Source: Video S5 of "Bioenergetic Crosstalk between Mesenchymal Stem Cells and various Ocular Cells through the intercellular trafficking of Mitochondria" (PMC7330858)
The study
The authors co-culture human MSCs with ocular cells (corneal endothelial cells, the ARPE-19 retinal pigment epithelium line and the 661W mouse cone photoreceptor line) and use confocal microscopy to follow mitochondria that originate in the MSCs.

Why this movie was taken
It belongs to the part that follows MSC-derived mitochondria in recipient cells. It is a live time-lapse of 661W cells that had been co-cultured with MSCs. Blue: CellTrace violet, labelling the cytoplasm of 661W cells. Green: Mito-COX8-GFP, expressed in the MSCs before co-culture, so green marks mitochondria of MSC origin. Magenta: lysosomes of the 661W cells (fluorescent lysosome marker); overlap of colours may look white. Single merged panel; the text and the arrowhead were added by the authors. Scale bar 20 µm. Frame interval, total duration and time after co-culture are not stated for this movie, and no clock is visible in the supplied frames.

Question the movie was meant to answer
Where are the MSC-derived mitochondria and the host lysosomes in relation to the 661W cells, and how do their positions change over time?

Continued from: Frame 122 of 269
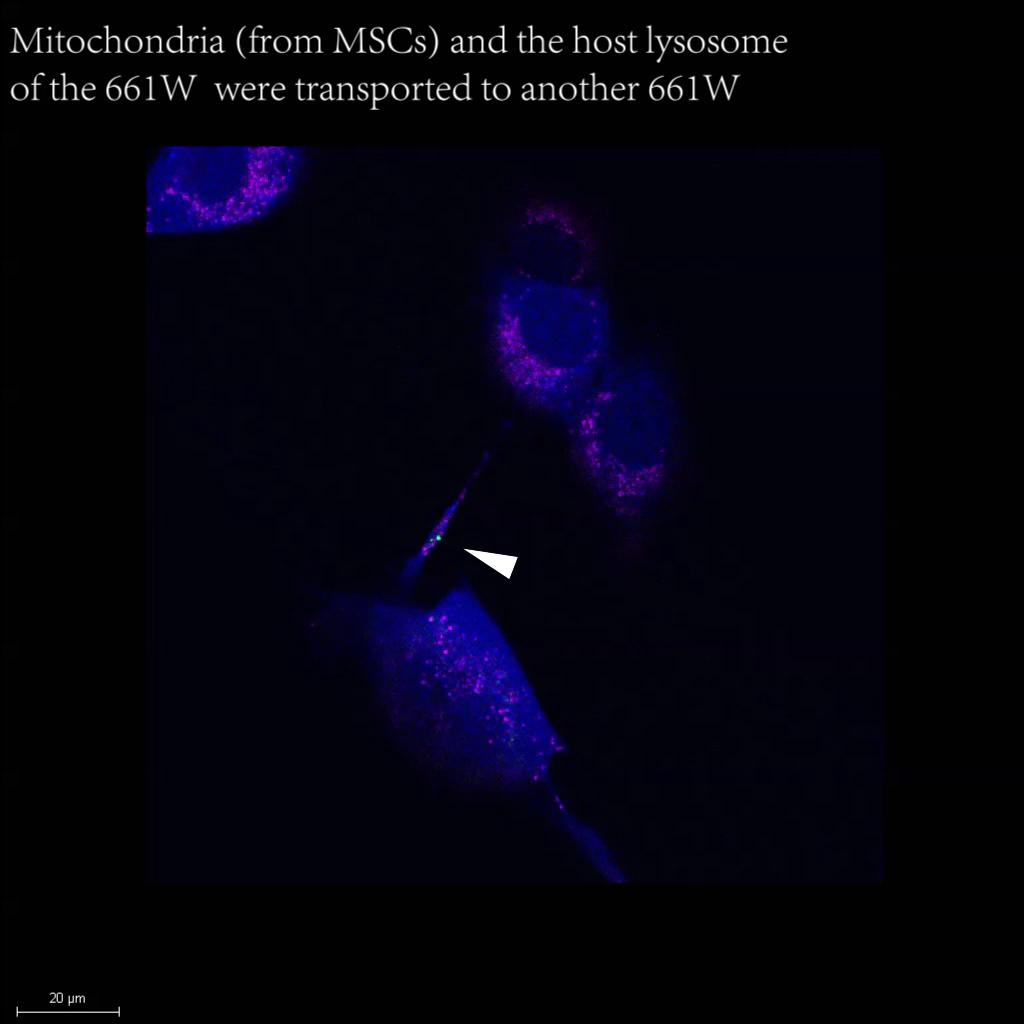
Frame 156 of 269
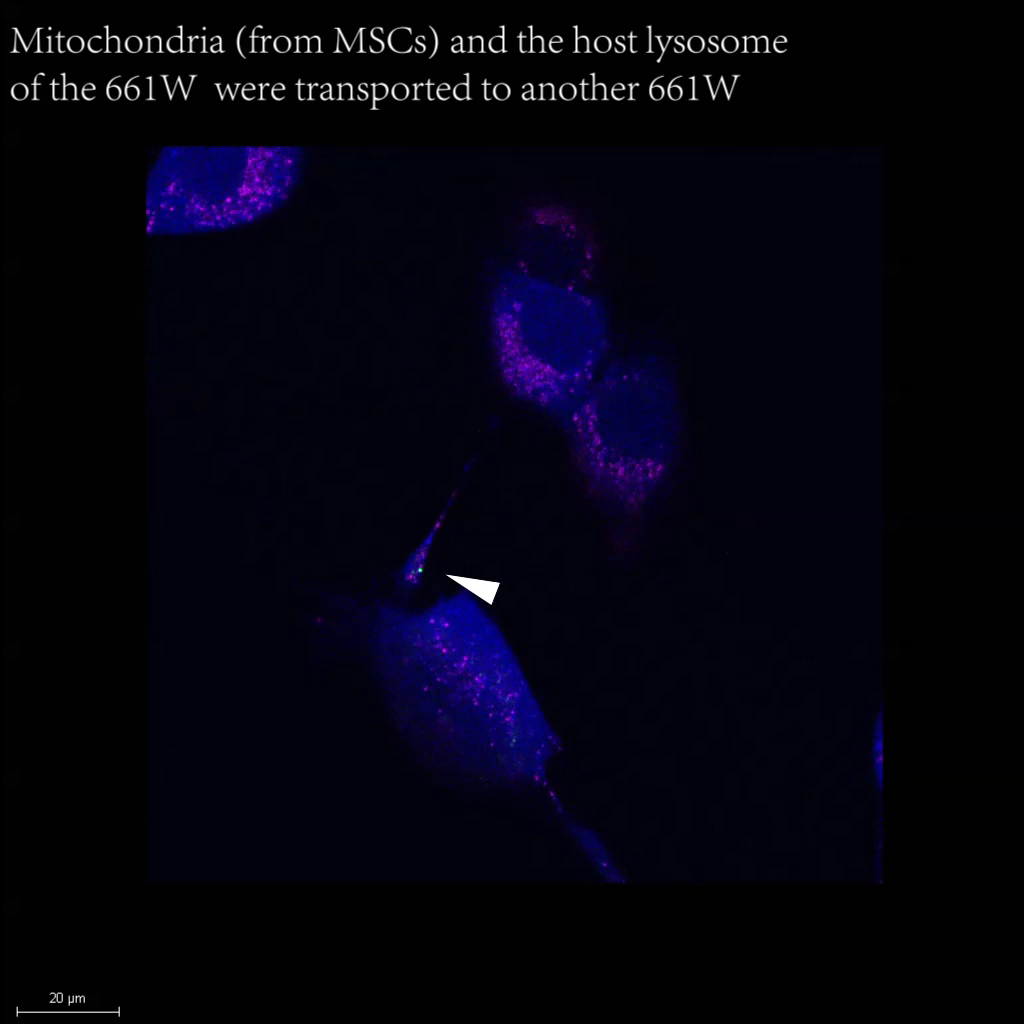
The process has brought its MSC mitochondria and lysosomes to the foot of the large 661W cell, and their advance is now slowing. The bright GFP punctum moves about 7 µm overall, but at roughly half its earlier speed by the end, leaving it 6-7 µm from the cell's edge. A trailing lysosome covers a similar distance, and the swollen stretch has merged with the basal cone into one CellTrace-filled wedge.

Behind it, the thread is breaking into beads: one CellTrace-filled bead stays put a few micrometres from the neighbour, while another creeps about 4 µm toward the large cell with no visible thread between them. This still fits cytoplasm draining along an anchored fibre, with the emptied fibre now thinning, pearling or snapping and leaving a remnant at its distal anchor. The slowing could reflect falling tension or flow spreading into the wider base; a process bending out of the focal plane could contribute.

A dark gap persists between wedge and cell, so continuity is inferred, not seen. The fainter GFP punctum dims but is still just detectable beside the bright one. Delivery has not occurred visibly, and the neighbour still shows no clear GFP.

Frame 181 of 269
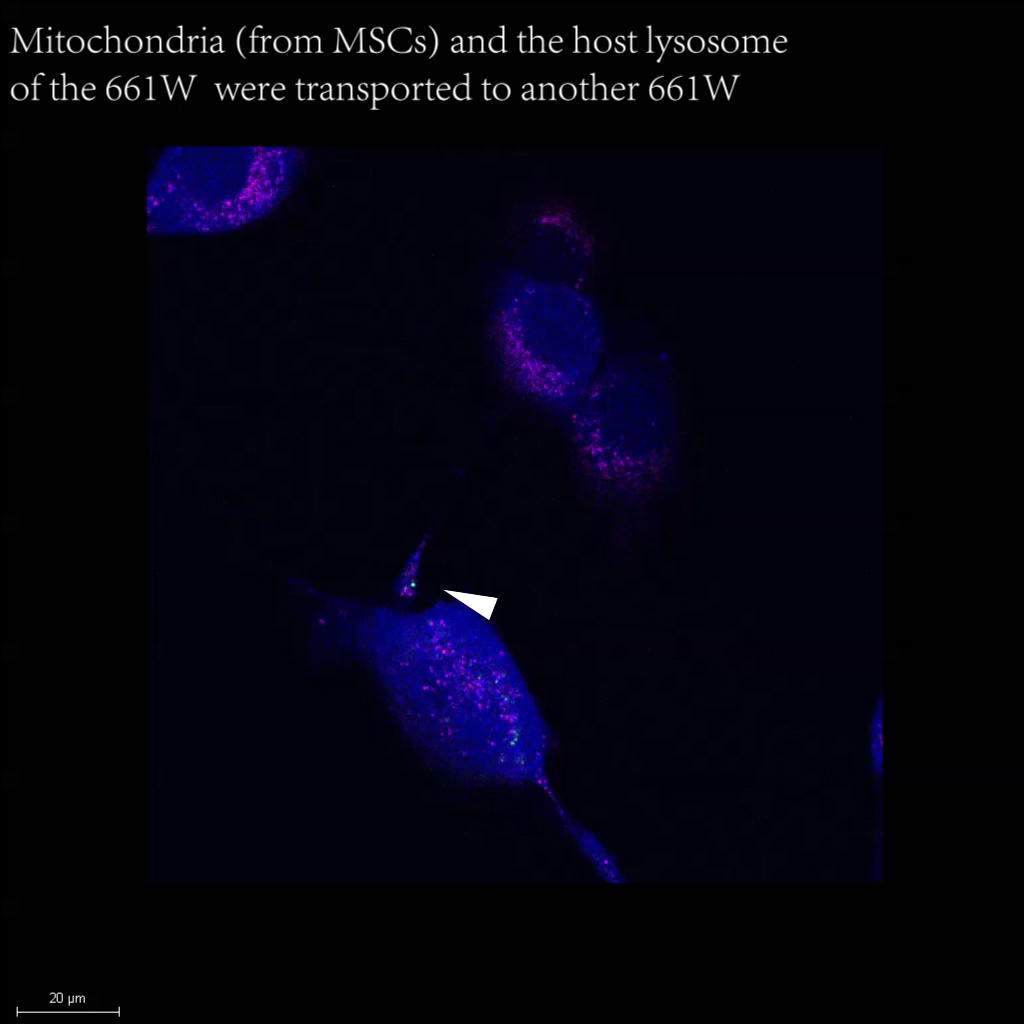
The process has brought the MSC mitochondrion almost to the large 661W cell, but the approach keeps slowing. The GFP punctum advances another 3-4 µm to within about 4-5 µm of the cell edge, and the lysosomes around it move by a similar amount. They still travel as a group in a shrinking, CellTrace-filled teardrop, which fits cytoplasm draining or the process retracting. The distal thread dims and then nearly vanishes; it may be thinning or detaching, but a late focus shift contributes.

That shift brings back the large cell's flat side extension, lysosomes and GFP puncta as the neighbours blur, so the donated mitochondria had left the focal plane rather than been degraded. The gap to the cell narrows to about 2-3 µm but persists even with the cell in better focus. This weakens my earlier slope explanation: the link may arch above this plane, or the teardrop may be a separate fragment. Delivery remains unseen, and the neighbour still shows no clear GFP.

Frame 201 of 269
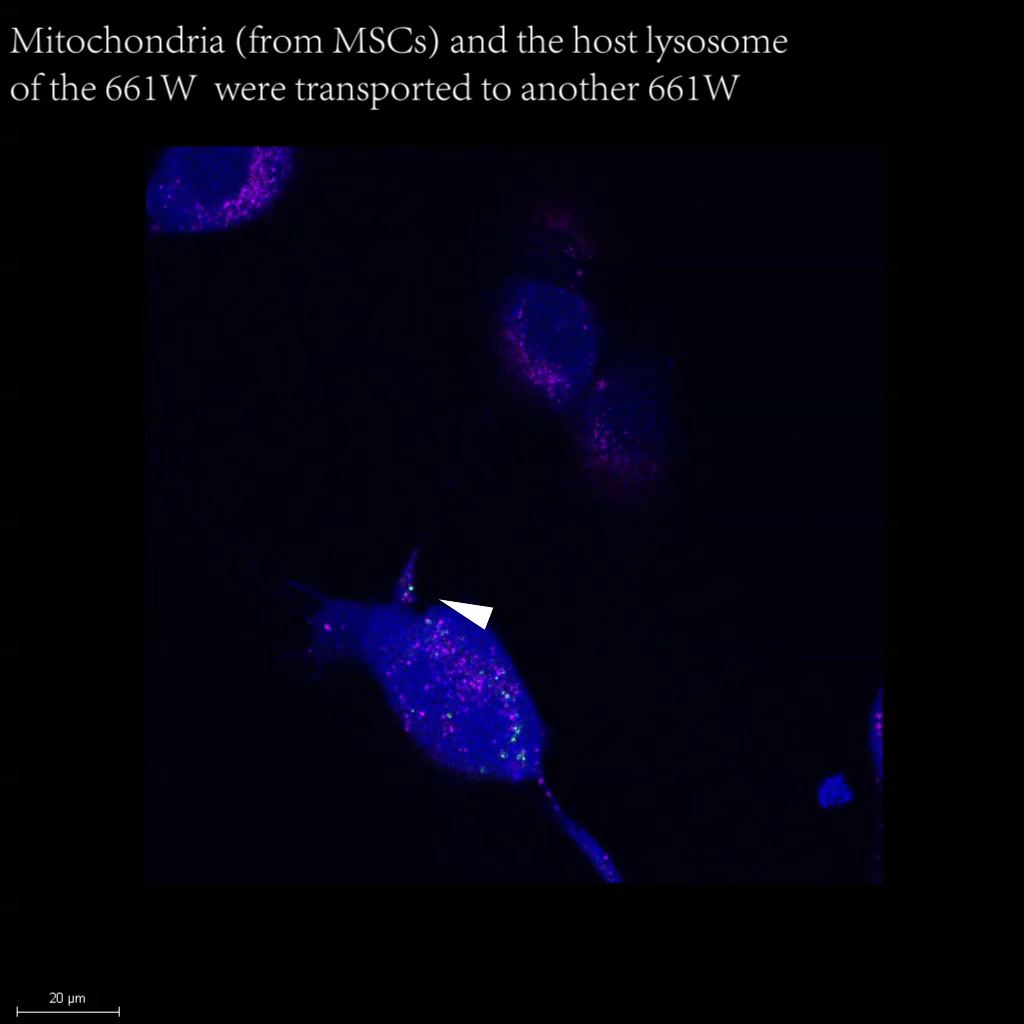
The MSC mitochondrion has almost stalled at the doorstep of the large 661W cell, while the gap beneath it closes. The bright GFP punctum advances only about 1 µm and stays 2-4 µm from the cell edge, with its lysosomes beside it. Between the base of the CellTrace-filled teardrop and the cell, CellTrace rises from roughly a quarter to half of the teardrop's own level, so the two now nearly or actually touch. This makes a detached fragment less likely and fits a retracting process whose base is joining the cell's margin, though part of the filling comes with a focus shift toward the large cell. The same shift exaggerates the loss of the teardrop's distal end.

The cargo may have stalled because its base has reached a bend in the process, or because the tension driving it has relaxed. Neither fusion nor delivery is shown.

Just inside the facing cell edge, a GFP-positive spot becomes visible beside lysosomes. It is probably resident material entering focus, since GFP also brightens deep in this cell and the side extension sharpens as the neighbours blur. A faint GFP signal still lies about 1.5 µm ahead of the bright punctum inside the teardrop, so the pair's fainter member need not have crossed.

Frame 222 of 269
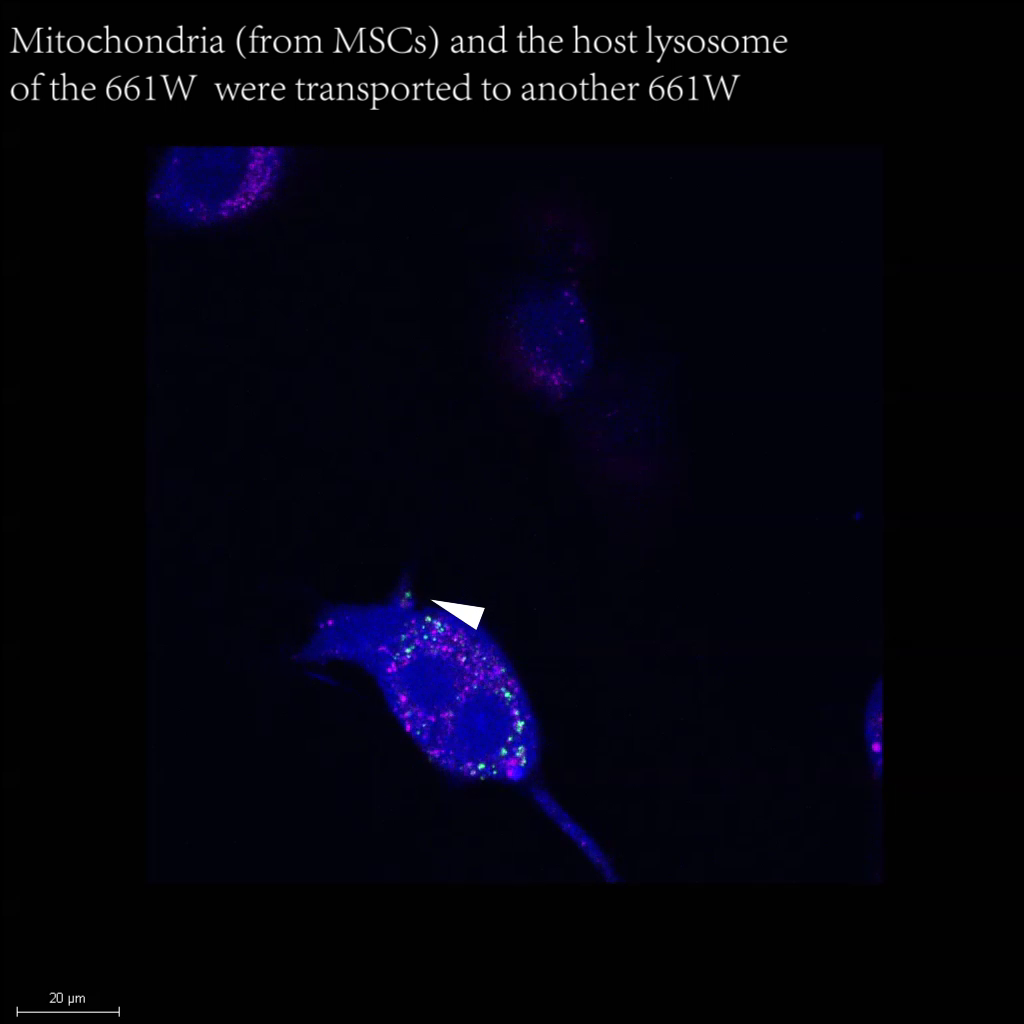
The large 661W cell and the teardrop at its edge are becoming one outline, while the MSC mitochondrion inside the teardrop creeps a little closer. The GFP punctum, with lysosome signal beside it, moves just over 1 µm, to roughly 2-3 µm from the cell edge. The CellTrace between the teardrop's base and the margin keeps filling in even before focus changes. This fits a retracting process joining the cell body, though the overlap could still be contact rather than continuous cytoplasm. The teardrop keeps its length almost to the end of the interval, so retraction of its tip has nearly stopped; it looks like a short spike only in the last frame, when focus drops again.

The focal plane steps toward the large cell late in the interval and once more in that last frame. The new section shows two nuclear outlines, supporting a binucleate cell, ringed by lysosomes and many small GFP puncta, some apparently overlapping. Their brightening coincides with the steps, so these are probably resident mitochondria entering focus, not a new influx; the spot noted earlier inside the facing edge now belongs to such a group. The neighbours fade, so their lack of clear GFP is uninformative here.

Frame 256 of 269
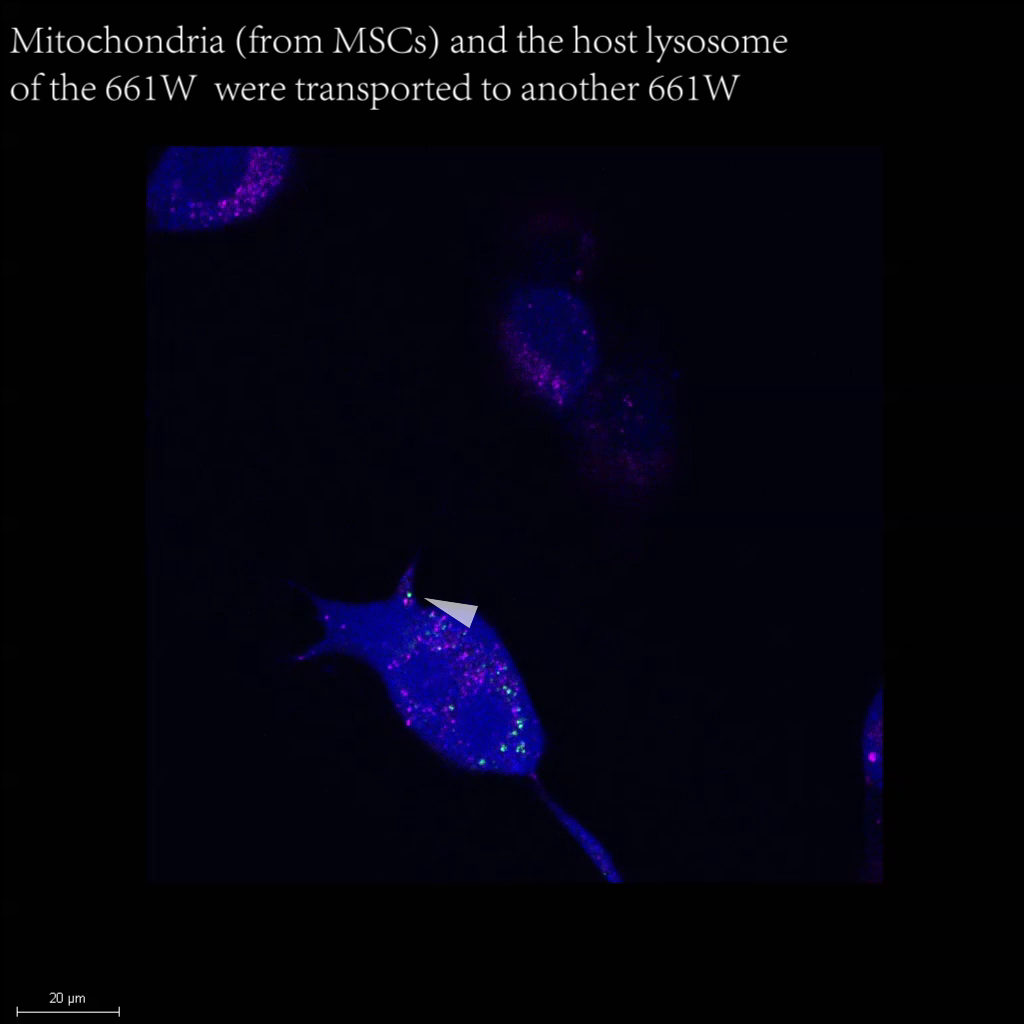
The MSC mitochondrion and its adjoining lysosome have come to rest at the base of a spike that now looks like part of the large 661W cell. CellTrace runs without a visible gap from the cell margin into a broad-based spike, which favours shared cytoplasm over a detached fragment, although the membranes are not resolved. The GFP punctum moves only about 0.2 µm and stays about 2 µm outside the body's contour, and the spike, roughly 8-9 µm long with small lysosomes along it, holds its length. Its tip reappears within a frame or two as focus moves back.

Retraction or cytoplasmic drainage has therefore probably run down, perhaps because tension has relaxed. The organelles have reached this cell's protrusion, but entry into the body is not seen. The resident GFP and lysosomes dim with the focal change, not necessarily through degradation. The neighbours, partly back in focus, show no clear GFP, so their role as donor remains unproven.

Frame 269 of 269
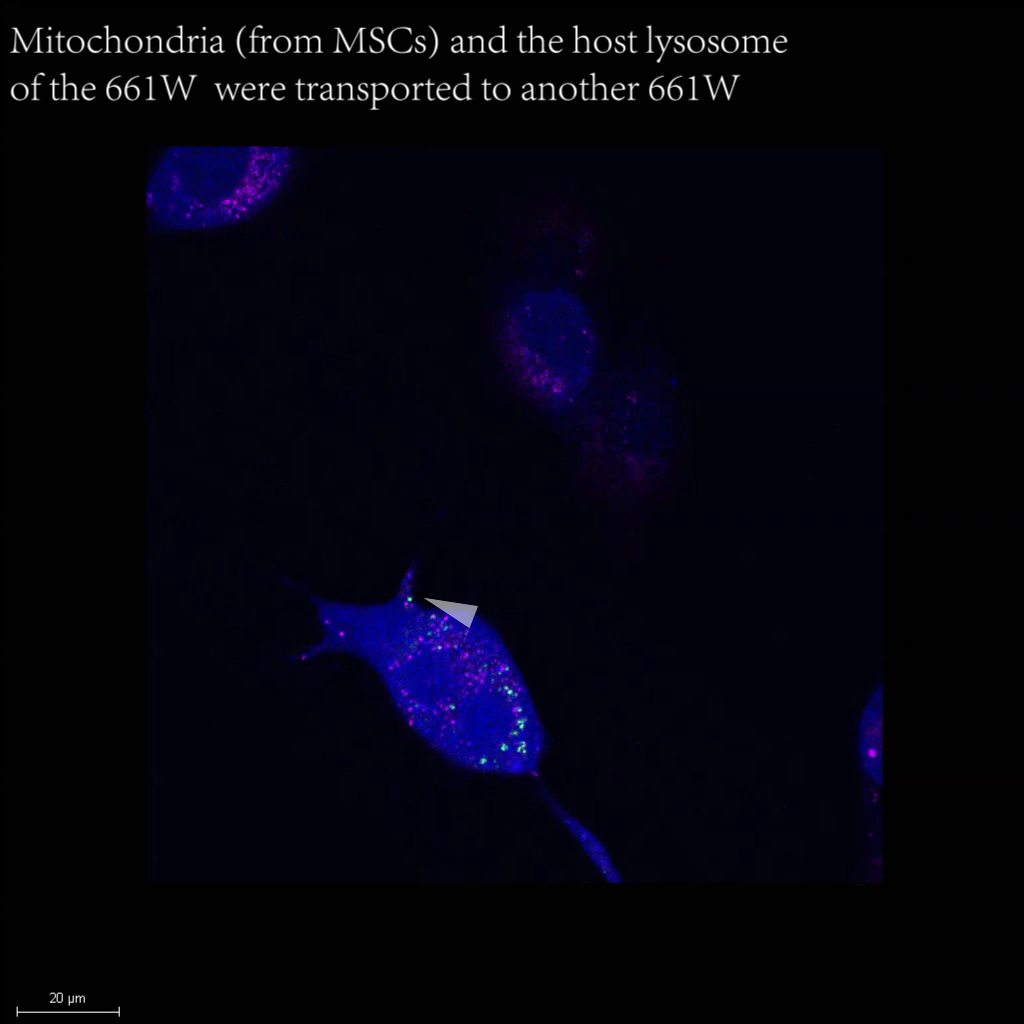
The large 661W cell holds its MSC mitochondrion and adjoining lysosomes at the base of the spike, with inward movement now almost exhausted. The GFP punctum settles a last 1 µm or less toward the cell margin and the spike slims, while its tip shows no clear further shortening. Slow residual retraction or drainage fits best. The resident GFP puncta stay among the perinuclear lysosomes, with no visible sign that the newcomer joins them.

Over the whole movie, host lysosomes and a close pair of GFP puncta travel together for nearly 40 µm toward this cell, slowing as they arrive. The cell contracts away from the neighbour early on, so the process was probably pulled free and drained back, with dynein possibly helping. The authors' caption reads this as transfer from another 661W cell. That remains plausible, because the forked end overlapped the neighbour's edge at the start and a bead of cytoplasm was left near it. But no donor is seen releasing GFP, and overlap in one optical plane does not prove a shared cytoplasm, so this cell may instead be recovering its own protrusion and cargo.

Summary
MSC mitochondria, marked by COX8-GFP, are already inside the large 661W cell at frame 1, among its perinuclear lysosomes. A CellTrace-filled process links this cell, at least in projection, to a smaller 661W neighbour, which its forked end overlaps. Near that end lie a GFP punctum and lysosomes; from about frame 27 a fainter second punctum is visible beside the first. These organelles travel together toward the large cell, covering roughly 40 µm of path by frame 269. The GFP averages about 0.2 µm per frame through frame 122 (peaking near 0.28), 0.14 between frames 122 and 201 while slowing throughout, and only about 0.03 afterwards; real times are unknown.

The large cell contracts at the same time. Its margin facing the neighbour and the organelles beneath it retreat about 5 µm in the first 50 frames, and its outline shrinks by nearly a fifth before any abrupt focus change. The fork lets go of the neighbour by frame 39. Through the middle of the movie, swollen cytoplasm moves with the cargo while the far end stays put, thins and breaks into beads, so a pulled process draining back into its cell probably dominates; dynein may help. The gap at the base fills with CellTrace from about frame 181 onward, and by frame 256 the remnant looks like a spike of the large cell, with the mitochondrion at its base. Repeated focus changes make fading or brightening poor evidence for degradation or influx.

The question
The movie answers it partly. It clearly shows where the organelles are: many GFP puncta lie among lysosomes in the large 661W cell, while another pair travels with lysosomes in the process (frames 1, 54, 122 and 201) and stops at the spike's base (frames 256–269). The neighbours show no clear GFP in the planes imaged.

It does not establish the caption's transfer between 661W cells. No donor visibly releases the cargo, an open bridge to the neighbour is not resolved, and the punctum never visibly enters the large cell's body. The lysosomes' cell of origin is also unknown, since both cells carry the marker. The large cell could be recovering its own protrusion.

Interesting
Lysosomes and the MSC mitochondria keep company over tens of micrometres and slow together, yet not rigidly: lysosomes overtake the bright GFP punctum in the first 30 frames, and a lone lysosome ahead gains about 5 µm on it by frame 96. They probably share flowing cytoplasm, with some independent transport. Fast volumetric imaging with a tracer dye, dynein or myosin II inhibition, and Rab7 contact-site perturbation would separate these.

The process ends as a thinning thread with a bead left near the neighbour. This suggests a retraction fibre at least as much as a tunnelling nanotube. A membrane label and photoactivation of cytoplasm in one cell would show whether the two were ever continuous.

Nearly all GFP puncta in the large cell carry strong lysosome signal at frame 1, but only about four in ten do at frame 269. Donated mitochondria may persist outside lysosomes, but the focal plane differs, the lysosome marker dims in another cell too, and very bright lysosomes may bleed into the GFP signal, so confidence is low. Z-stacks with a pH-sensitive mitochondrial reporter and a membrane-potential dye would test it.

The GFP-rich cell appears binucleate, whereas neighbours have no clear GFP. Fusion with an MSC could deliver mitochondria in bulk, although failed cytokinesis could also give two nuclei. This is speculative; a human-specific nuclear antigen would show whether one nucleus came from an MSC.

